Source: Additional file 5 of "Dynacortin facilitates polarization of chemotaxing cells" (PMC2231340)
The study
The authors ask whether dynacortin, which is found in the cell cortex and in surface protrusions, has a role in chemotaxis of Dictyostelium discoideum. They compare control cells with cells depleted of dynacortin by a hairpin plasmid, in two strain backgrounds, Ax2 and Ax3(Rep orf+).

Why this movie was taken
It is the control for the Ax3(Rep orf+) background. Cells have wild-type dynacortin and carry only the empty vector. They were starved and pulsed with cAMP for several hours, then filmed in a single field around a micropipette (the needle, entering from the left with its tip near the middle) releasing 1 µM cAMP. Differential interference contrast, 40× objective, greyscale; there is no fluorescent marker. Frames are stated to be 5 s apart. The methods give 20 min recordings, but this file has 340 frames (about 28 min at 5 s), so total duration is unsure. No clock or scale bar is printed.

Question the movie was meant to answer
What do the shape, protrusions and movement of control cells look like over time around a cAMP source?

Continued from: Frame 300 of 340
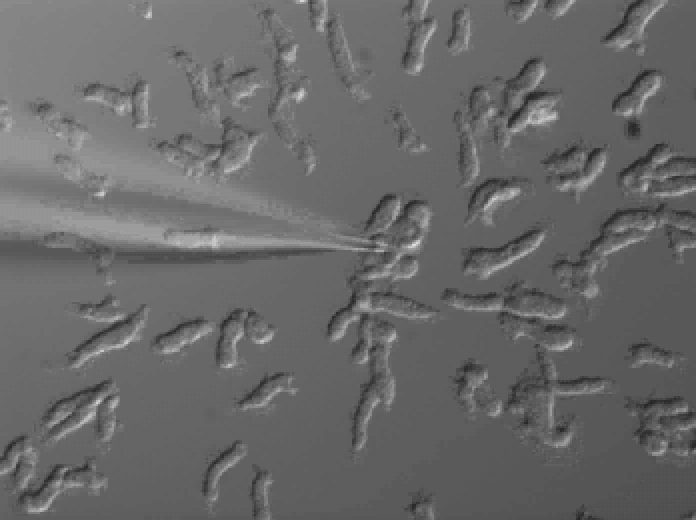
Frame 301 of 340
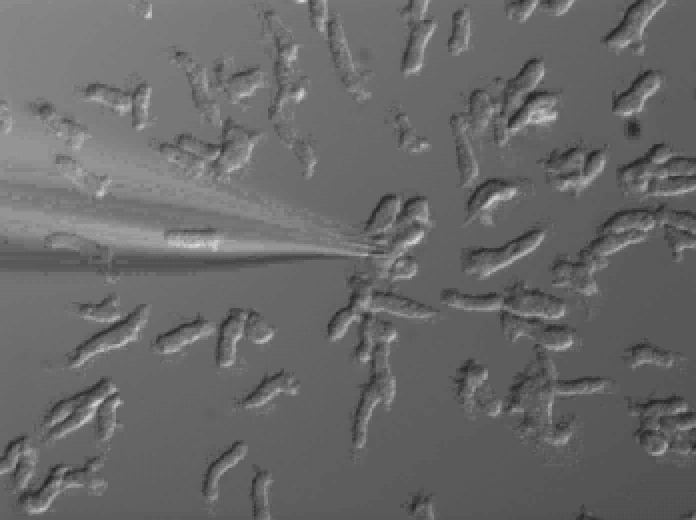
The cells hold the axes they had 5 s ago, with no clear turning or travel, so the late recruitment left of the source is still carried by polarity already built into their cortices. Change is limited to the edges, where actin turns over fastest. The leading point of the lower-left rod looks slightly blunter, and the smooth rod ahead of it shows a small bump on its upper flank near the front. The first may be new actin filling the tip and the second a side protrusion starting, but both are within the flicker seen between neighbouring frames.

At right, the two-lobed cell's lower, source-facing end tapers to a somewhat finer point, continuing its earlier extension. The mound and column stay joined. The needle drops slightly over the mound, so the altered outlines there cannot be read as cell rearrangement, and the gradient is again being nudged. Any steering response would need tens of seconds to show.

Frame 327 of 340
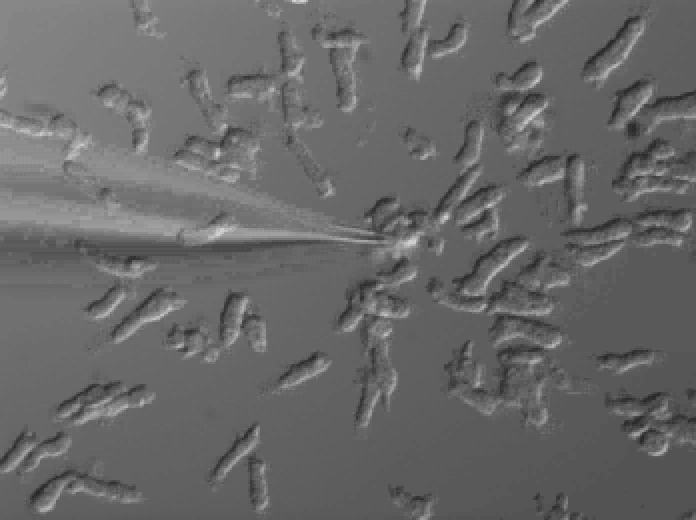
Two cells now pull free of the stalled upper-right group and reach the mound, so that bunching does not trap every cell. Over these 130 s, one stretches into a thin bridge toward the source within about 65 s, then draws up its rear while a second cell follows close behind. Actin assembly ahead and later myosin II retraction would probably explain that order. The remaining cells of the group stay heaped together, so local cAMP or adhesion could still be holding them. At lower right, the opened ring spreads into a loose clump that drifts inward.

Left of the source, lobe competition ends both ways. The cell below the lagging rods loses its split front and advances as a smooth rod, and another rod near the bottom forks, then straightens. The previously smooth tipward rod instead breaks into lobes and stalls. The pointed lower-left rod keeps advancing with a broader front, and the off-course cell emerges beneath the shaft and turns to lie along it, while the one ahead curls its front upward. The needle rises into the mound, so its changed outline is not clear evidence of tightening.

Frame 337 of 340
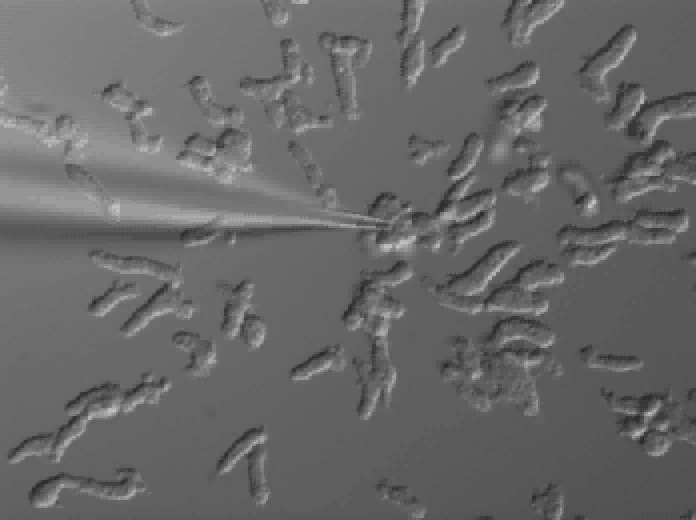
The cells keep advancing over these 50 s, but head-to-tail contacts form and break as they do. At lower left, trailing cells stretch until their narrow fronts meet the rear of the group ahead, making a longer inward file within about 35 s. Rear-released cAMP could guide them, though the needle lies in a similar direction. Above the tip, the lead cell instead pulls its rear free and advances, while the cells behind it break into lobes, so contact does not ensure coordinated movement.

Beneath the shaft, the off-course cell lengthens into a smooth rod, with its front still sloping slightly away from the tip. Its front nears the pointed rod's, which bends outward, perhaps deflected by its neighbour. At right, a rod arches and goes partly out of focus, and so does one end of the heaped upper-right group, so these cells are probably lifting off the substrate, the latter perhaps by climbing over one another. The mound changes little; the needle rises too late to explain the earlier steering.

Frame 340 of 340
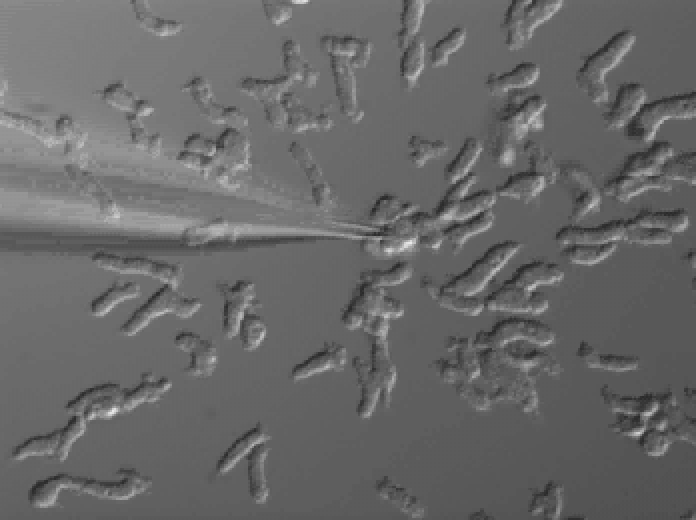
The cells are still steering and joining files as the recording ends, though 15 s allows only local front remodelling, not much travel. Left of the source, the pointed rod reshapes its knobbed, outward-bent front into a tapered lobe aimed more inward, so the outward bend was brief. New actin assembly on the up-gradient side probably outgrew the old lobe, while the smooth rod beside it holds its off-course axis.

On the inner right, a cell narrows its front until it meets the rods feeding the mound, and its rear trails out behind it. Relay could guide that contact, but the needle lies in the same direction. The arched rod farther right bends more and changes focus, so it is probably still partly lifted.

The mound persists and many surrounding axes still point inward, so these control cells sustain recruitment despite reversible fronts. Recruitment is not complete, though: the upper-right heap, a loose clump at lower right and the cells packed around the second rounded cell all remain short of the tip. The needle drops again, too late to explain much of this steering.

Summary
Starved Dictyostelium amoebae sense cAMP through surface receptors. In other work, Ras signalling then biases actin assembly toward the source, with PI3K helping but not essential for sensing (PMC3969243), while myosin II retracts the rear and side lobes. Cross-linkers such as dynacortin could tune cortical stiffness and front shape.

At 0 min (all times assume 5 s per frame), scattered cells carry several lobes and spikes with no common heading. By about 4 min more have one dominant axis, and by 7 min nearby cells converge on the tip. A cluster forms there by 10–13 min, as rods enter from the right, some head to tail. By 18 min it is a compact mound fed by a column, and by about 21 min cells on the left also turn inward. Not all cells join: one group stalls at upper right, and from about 17 to 24 min cells at lower right curl into a loop. From 22 to 28 min fronts still split, bend and recover and files break and re-form, yet recruitment continues. The mound loosens at times but persists to the end. The needle tip wandered repeatedly, by up to about one cell length, so the gradient was never fixed.

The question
The movie answers this clearly in qualitative terms. Control cells change from multi-lobed and spiky (frame 1) to mostly elongated, with one main front and a retracting rear (frames 86, 156). The median length-to-width ratio of isolated cells rises from about 1.3–1.6 in the first 4 min to 2.0–2.3 between 10 and 18 min, though only 3–11 cells per frame could be separated. They move toward the source and gather there, often touching head to tail (frames 156, 291, 340), as in the paper's Ax2 control movie. Polarity is reversible: fronts fork and one lobe wins (around frames 270–291), and a few cells stay lobed or unrecruited.

It answers only partly in numbers, because there is no scale bar, the duration is unsure and the needle moves. It cannot show dynacortin's role alone. In the paper's one movie of depleted cells of this strain, the same ratio stays near 1.2–1.4 and few cells reach the tip, but that is a single field and many of its cells are rounded from the start. No marker reports actin, signalling or dynacortin itself.

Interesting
1. Recruitment is uneven around the source: cells left of it, many beside or under the shaft, align late, around 21 min. The needle may distort the gradient or flow, or relay may start elsewhere. The delay is fairly clear, its cause unknown. Image a fluorescent dye from the needle and repeat with the needle entering from another side.

2. Cells also organise around points other than the needle. The upper-right group bunches short of the tip and by about 27 min has released only two cells to the mound. At lower right, cells hold a loop for several minutes before it opens into a clump, and others pack around a rounded cell. A loop cannot follow the needle's gradient alone, so local cAMP relay or contact following (PMC7213982) is likely, but the movie cannot separate them. Test with a cAMP sensor, and with cells lacking the adenylyl cyclase ACA or the adhesion protein TgrB1.

3. The spiky cell above the shaft smooths into a rod, then spreads into lobes again, while two rounded cells, one below the shaft and one at lower right, never approach. Cells may differ in developmental state, adhesion or health. The variation is clear, its cause speculative. Combine a cAR1 or developmental reporter with Ras-activity and actin markers in tracked cells.

